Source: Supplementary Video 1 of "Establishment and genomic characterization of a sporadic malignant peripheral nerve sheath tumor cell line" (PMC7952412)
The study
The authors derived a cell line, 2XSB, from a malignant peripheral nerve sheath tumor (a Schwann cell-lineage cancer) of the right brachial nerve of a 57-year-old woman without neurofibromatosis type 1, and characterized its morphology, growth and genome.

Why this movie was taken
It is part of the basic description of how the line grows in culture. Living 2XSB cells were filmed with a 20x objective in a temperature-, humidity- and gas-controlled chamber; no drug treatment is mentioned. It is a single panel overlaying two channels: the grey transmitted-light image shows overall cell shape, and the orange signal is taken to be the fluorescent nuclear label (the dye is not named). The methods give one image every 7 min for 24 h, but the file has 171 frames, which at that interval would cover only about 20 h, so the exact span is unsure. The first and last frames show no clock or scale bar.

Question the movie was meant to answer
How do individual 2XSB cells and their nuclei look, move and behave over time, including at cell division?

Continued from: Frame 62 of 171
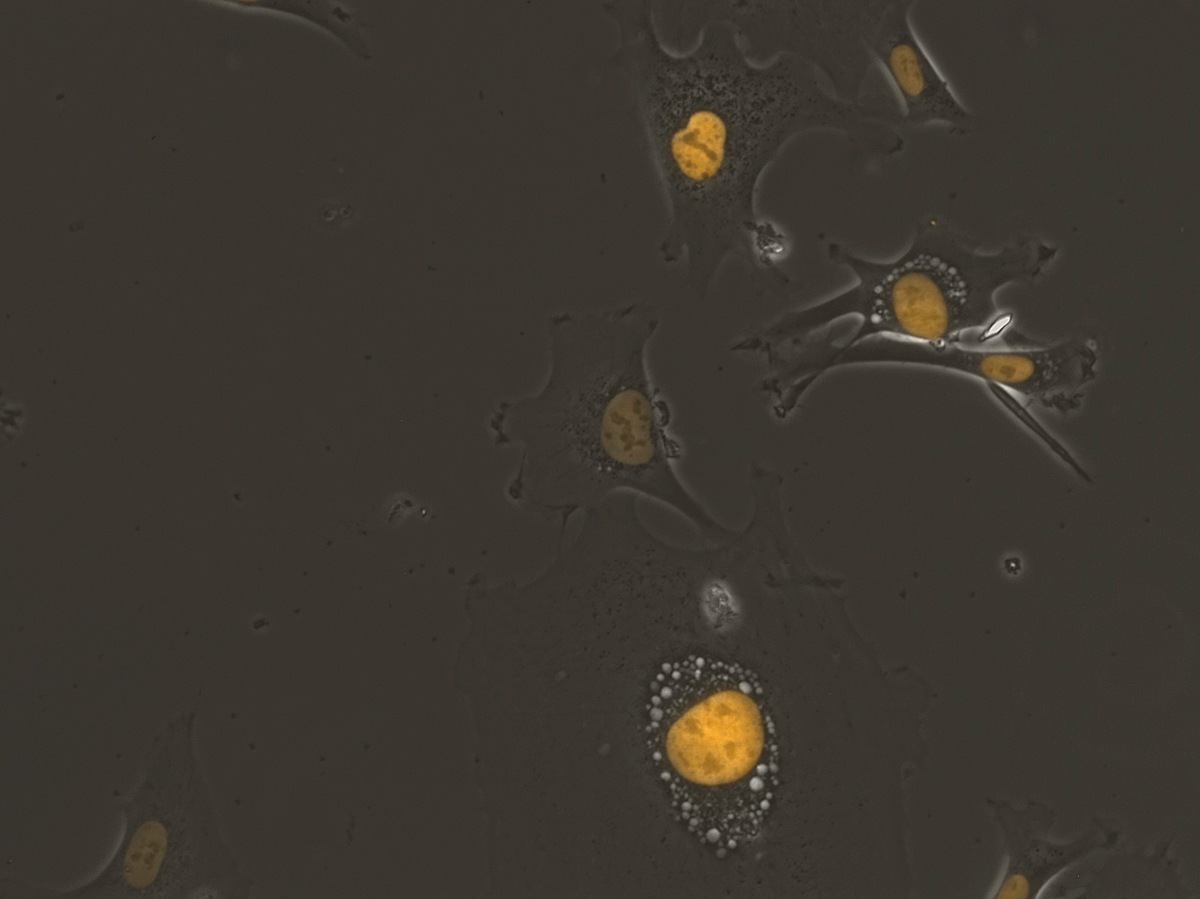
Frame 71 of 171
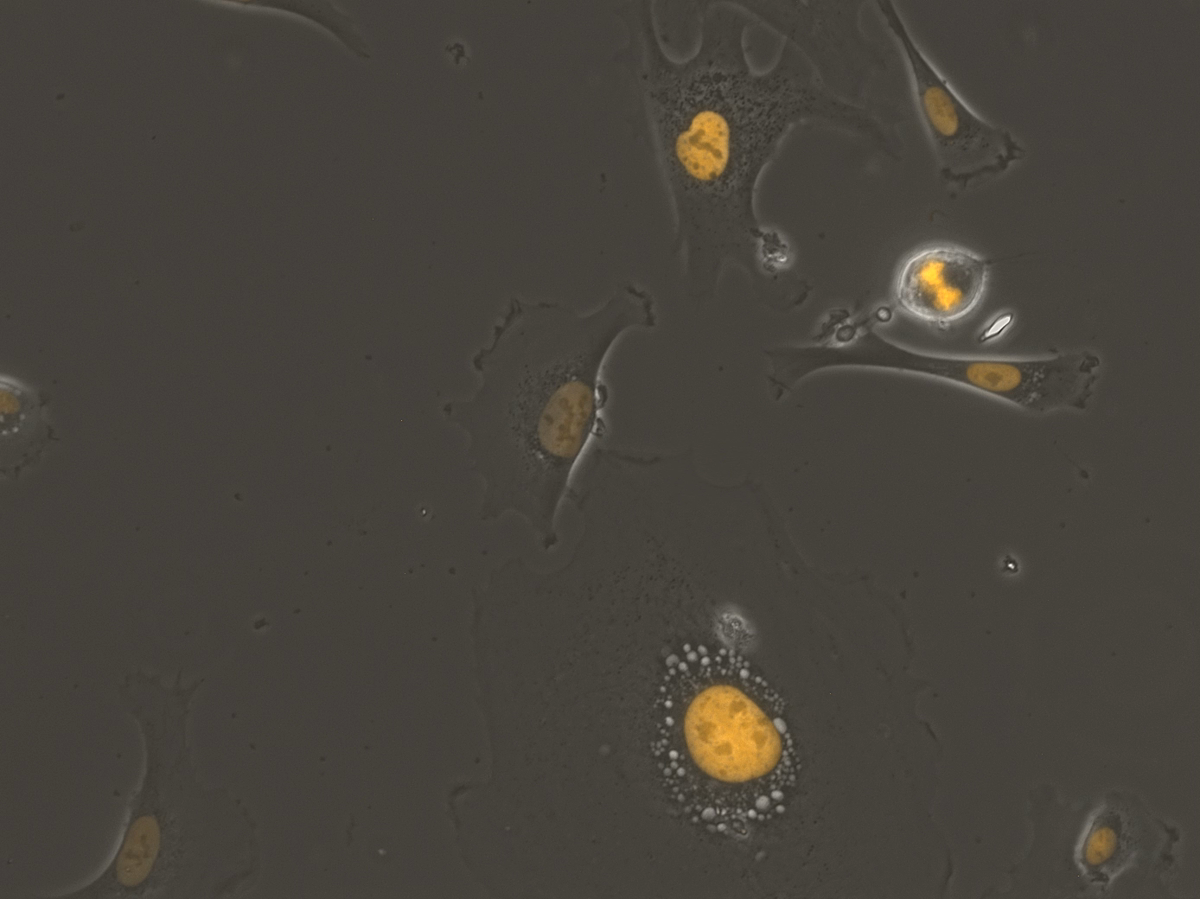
The larger paired cell has entered mitosis, the first division attempt in view. Its arm across the smaller cell goes first: the outer stretch shrinks to a beaded strand and a small stub on the substrate, and the root thins away about 21 minutes before the cell is spherical (at 7 minutes per frame). That root, exposed as the two bodies part, shows the arm was the larger cell's own. Its nucleus then shrinks and becomes compact, bright and irregular. About 14 minutes later the cell is a phase-bright sphere holding a pinched, two-lobed chromatin mass. This fits prometaphase, with chromosomes still gathering on a spindle; no clean metaphase plate is visible. Anaphase seems early, and a multipolar spindle remains possible.

The cell ruffles until shortly before rounding. Its long prongs then thin, leaving beaded remnants and a fine opposite strand, probably retraction fibres. In other cells, Cdk1-driven adhesion loss, cortical myosin and osmotic pressure produce such rounding, giving the spindle room.

Its smaller partner stays flat, so rounding is not a shared response. The central cell's tail lets go of the giant's peak, which then flattens, and its nucleus moves on behind a broad ruffling front. The compact cell beside the notched-nucleus cell turns back, its nucleus following a new ruffled front toward the mitotic cell.

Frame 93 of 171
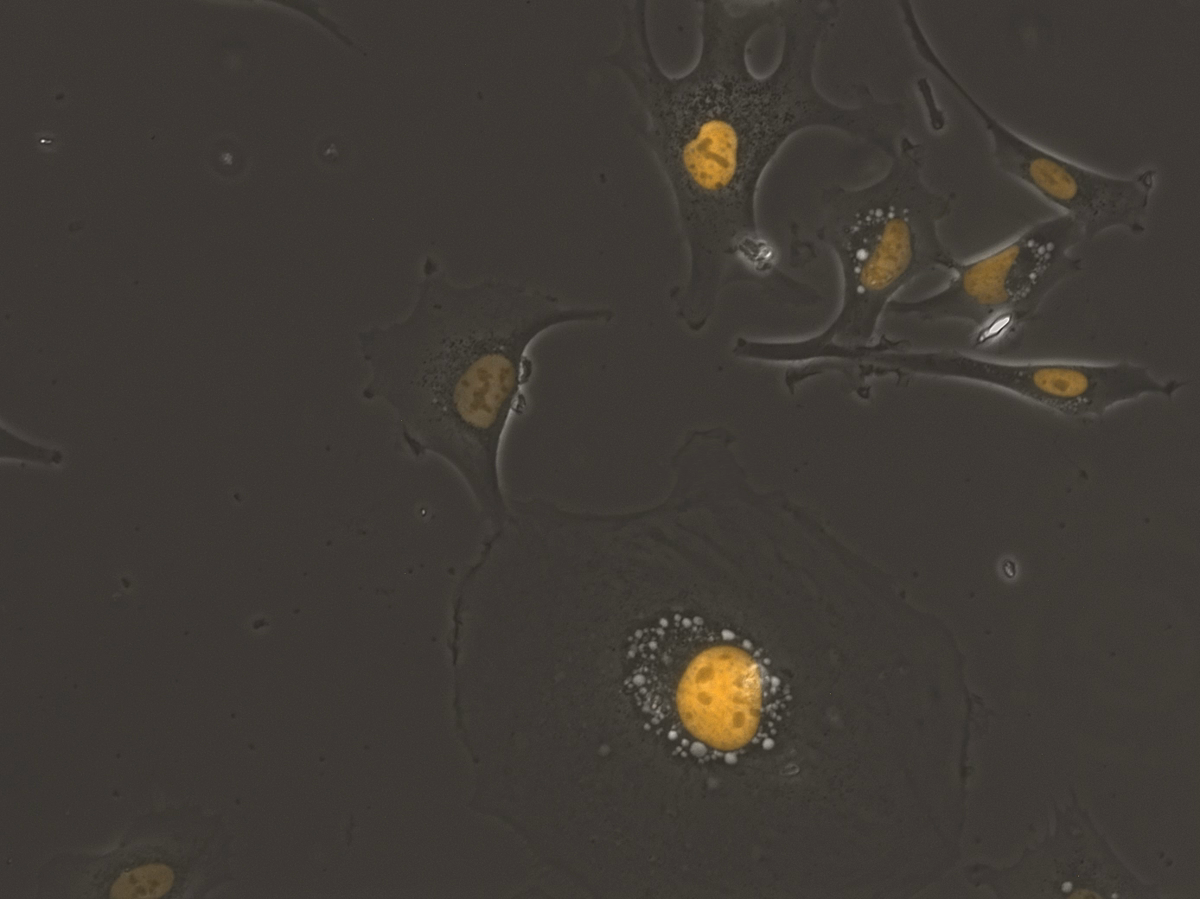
The mitotic cell completes a two-way division, ruling out the early anaphase and multipolar spindle I considered earlier. Its chromosomes line up as a single plate, held for at least 42 minutes (at 7 minutes per frame). Within the next frame two chromatin masses have parted and a furrow is cutting between them, and one frame later two round daughters hang together by a narrow neck. One flattens while its sister is still round, so adhesion is regained unequally. Both are soon spread, joined at a narrow point, perhaps a midbody bridge; abscission is not resolved. The nuclear signal dims as chromatin decondenses, showing that compaction affects it. Vesicles gather on the nuclear faces away from the sister, probably around the former spindle poles. One daughter extends a stalk across the mother's former partner, then broadens it.

That partner stretches further, its nucleus moving away from a long, ruffling tail. The central cell migrates persistently, its nucleus following the front away from the giant, though its rear reaches the giant's corner. The giant's nucleus creeps forward, while the compact cell travels past the daughters.

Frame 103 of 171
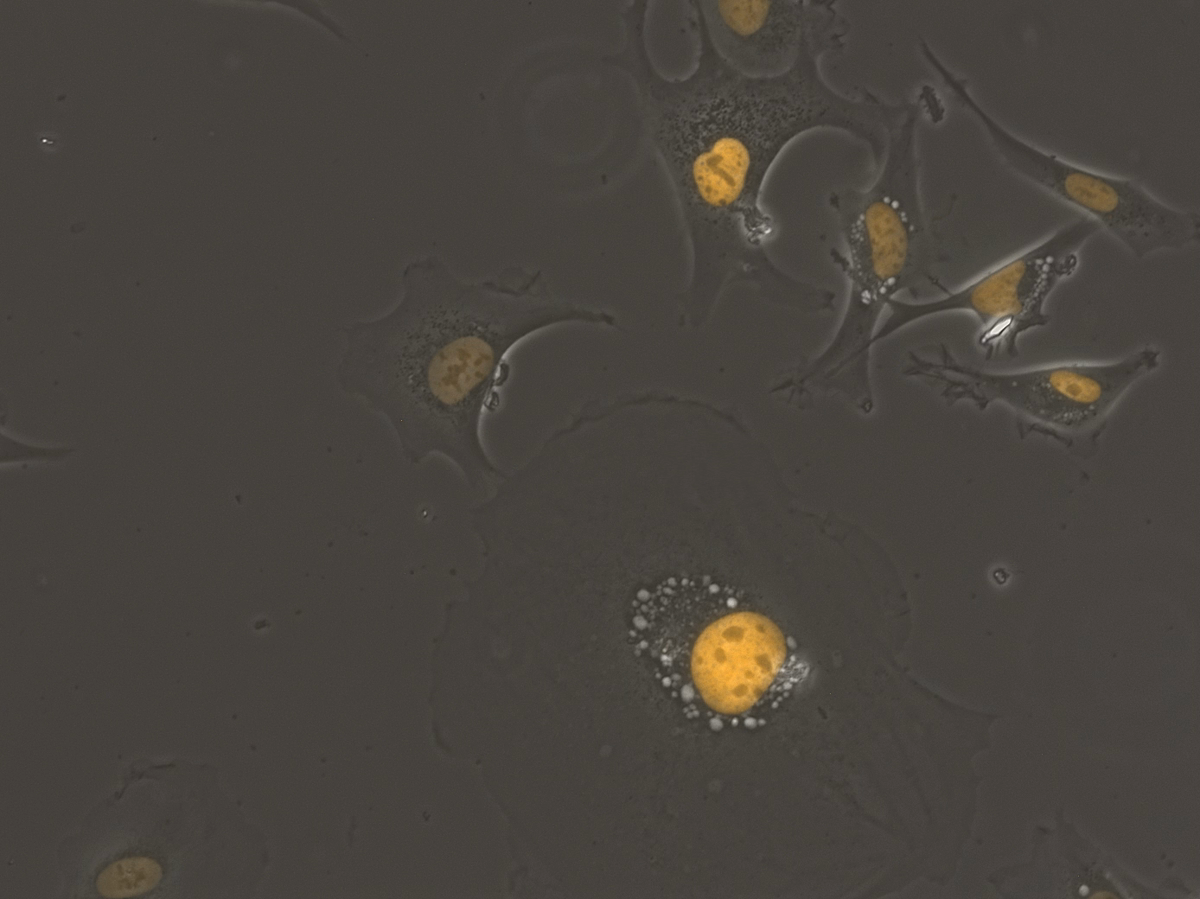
The mother's former partner finally frees its long tail, showing how much tension it carried. The tail's far tip withdraws first, and for about 35 minutes (at 7 minutes per frame) the remainder stays anchored near a daughter's foot while the nucleus sits slightly back and the flank ruffles. The tail then collapses within about one frame, the body contracts and the nucleus shifts forward. This fits a myosin-loaded rear failing at its last adhesion. Within 14 minutes the cell regrows branched protrusions on that side, so release does not fix its direction.

The daughter beside it spreads its foot into prongs, and its sister's process now reaches across that foot. Vesicles surround two ends of the first daughter's nucleus, so their earlier placement away from the sister was temporary.

The giant's lamella fills the hollow beside its peak into a broad dome, its nucleus advancing behind. The central cell keeps migrating away. A cell that is round and phase-bright at the field edge, then flattened with its nucleus visible, joins the notched-nucleus cell; it may be newly divided, but no division is seen.

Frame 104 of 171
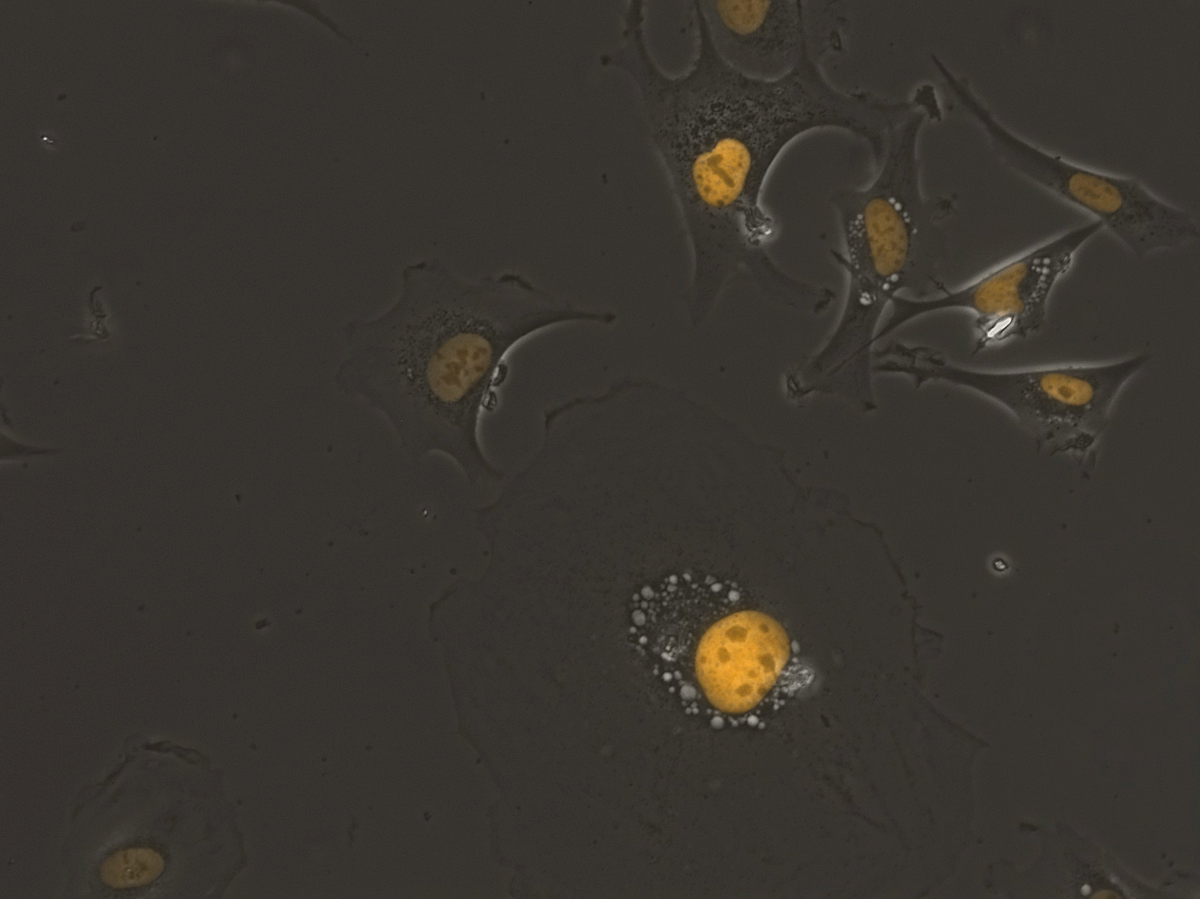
The mother's former partner is turning the side that lost its tail into a new front. Within about 7 minutes (at the 7-minute interval), its branched protrusions lengthen toward the nearer daughter, thicken into a ruffled tip and reach, or nearly reach, the edge of her foot. The nucleus shifts slightly the same way, while the opposite end loses its knobbed, ruffled tip and tapers smoothly. The flank ruffles also gather into one patch. Actin assembly is probably becoming concentrated in fewer places, although one interval cannot show whether this polarity will last, or whether contact will halt the advance.

The daughter's foot keeps its prongs with a taut, inwardly curved edge between them, and the tip where her sister's process crosses folds up, perhaps as local adhesion weakens.

The giant cell's ruffles fade along much of its domed front and become clearer on the flank nearer the former partner, while its nucleus creeps that way. This again fits patchy, short-lived protrusion. No cell enters mitosis.

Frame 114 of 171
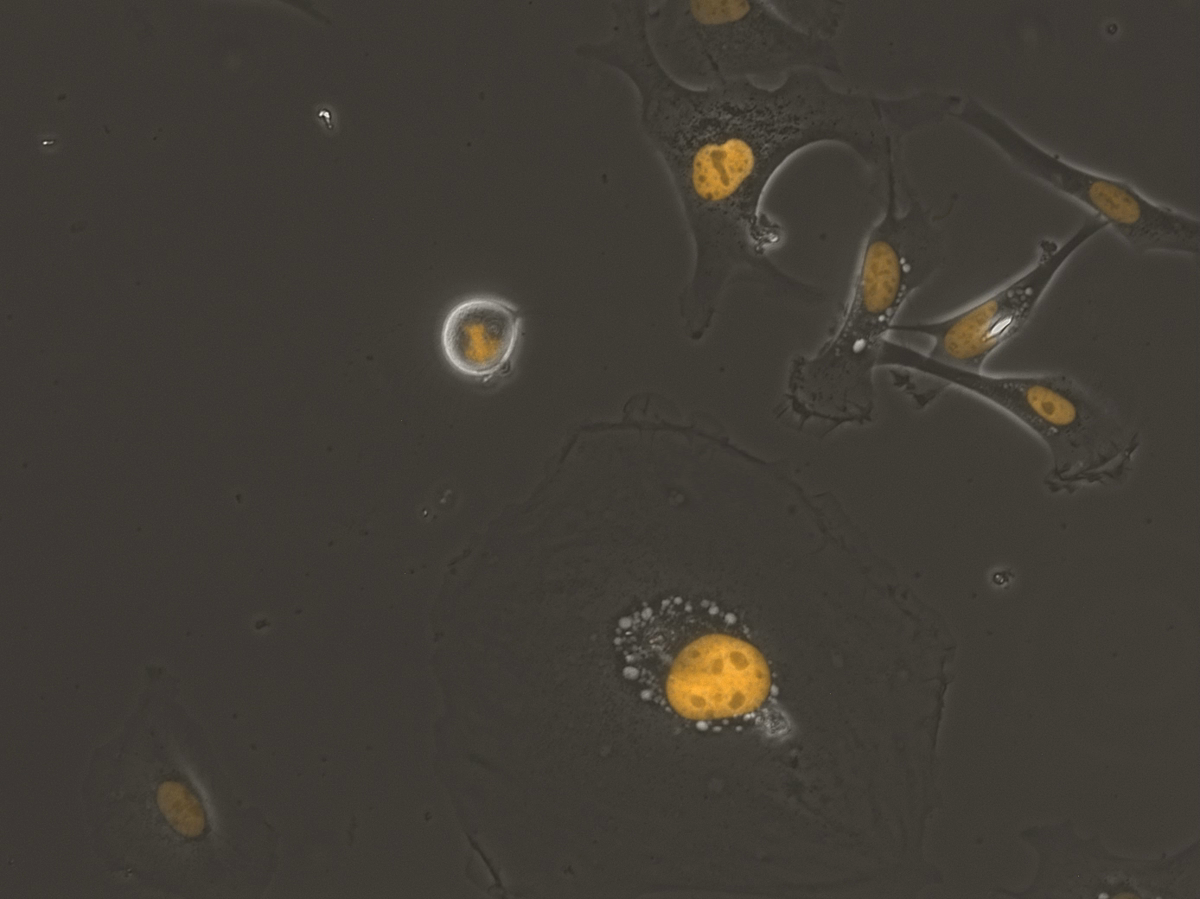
The central cell abandons migration and rounds up, probably entering mitosis. It stays spread with its front ruffling, then draws in almost its whole margin within about 7 minutes (at the 7-minute interval), keeping one short tail. About 14 minutes later it is a phase-bright sphere with an irregular, lobed chromatin mass, which fits prometaphase. No metaphase plate is visible yet, and detachment or early death remains possible. The first mitotic cell's nucleus condensed clearly before rounding; here condensation is not evident beforehand.

The mother's former partner loses the front I described: its arm at the daughter's foot thins to a tether while ruffles build on the far side, as contact inhibition would predict. The daughter concentrates protrusion in its foot, which fans out and ruffles as its nucleus follows and its opposite end thins. Its sister's process withdraws from across that foot.

The giant's dome sharpens into a ruffled peak, then refills into a broad front, while its nucleus turns and slips back, so its earlier advance was not persistent.

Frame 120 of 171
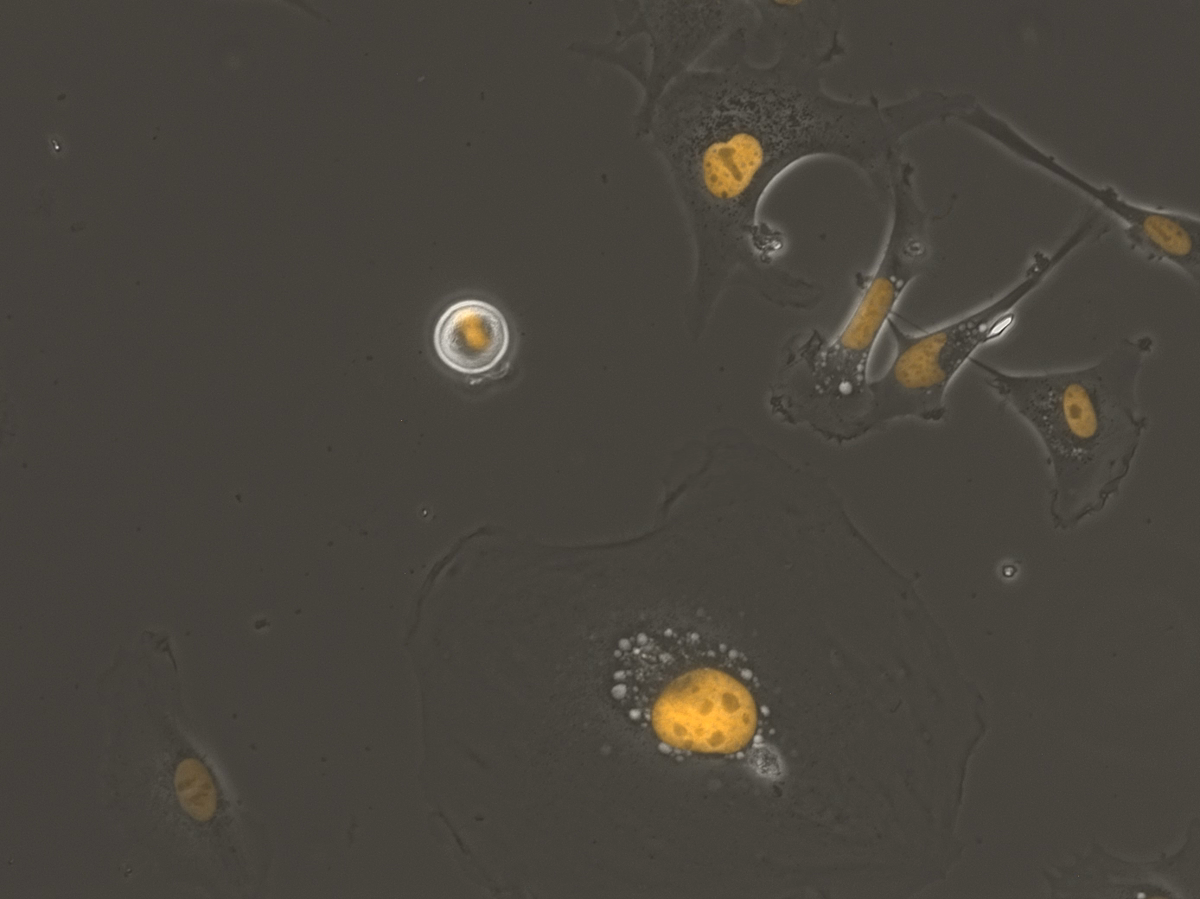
The rounded central cell is in mitosis and aligns its chromosomes. Within about 7 minutes (at the 7-minute interval) its lobed chromatin becomes a compact bar, a metaphase plate seen edge-on, which persists to the end of this interval without separating. This argues against the early death I left open. The hold is probably the spindle checkpoint delaying anaphase, perhaps over late attachments, although a tilted spindle could hide some progress.

The former partner's arm holds for about 14 minutes, then lets go of the daughter's foot within one frame and shortens to a thin link at her sister. Its nucleus turns and moves away as the cell fans out. The sister, already ruffling beneath that arm, spreads lamella alongside the foot; her nucleus follows, deeply indented beside clustered organelles. The daughter's nucleus elongates as it is drawn down the process toward her foot.

The giant cell pulls in its flank nearest the mitotic cell, leaving a peak, and spreads sideways; its nucleus keeps retreating.

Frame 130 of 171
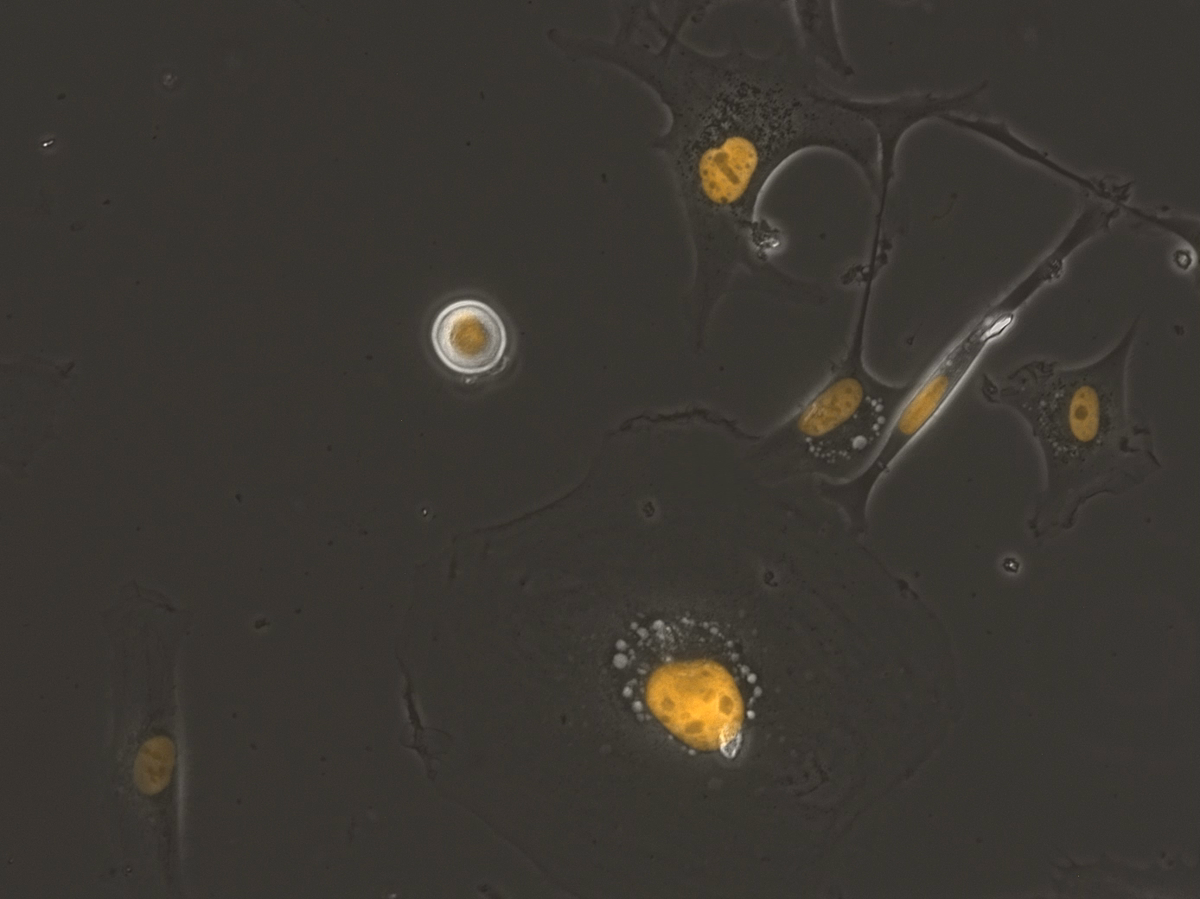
The mitotic cell still has not entered anaphase about 70 minutes later (at the 7-minute interval). Its edge-on plate persists for most of that time, then becomes a rounder, dimmer disc, most simply a plate tipping toward face-on as the spindle rotates. Loss of alignment is possible, but no separated chromosome sets appear. The hold still fits checkpoint delay.

The daughter finishes shifting her weight: her nucleus slides into the foot early on, and the former stalk thins to a trailing tail. Meanwhile the giant cell spreads its front until it meets both sisters. Around that contact, the daughter's foot loses its ruffles, while her sister narrows within about 14 minutes into a taut spindle shape whose nucleus elongates and loses its notch. Contact-triggered contraction is plausible, though tension between the sister's two ends could suffice. The giant keeps ruffling, so any inhibition is unequal; its nucleus tapers to a point.

The former partner breaks its last link and shrinks, then ruffles back toward the sisters, with little net nuclear movement.

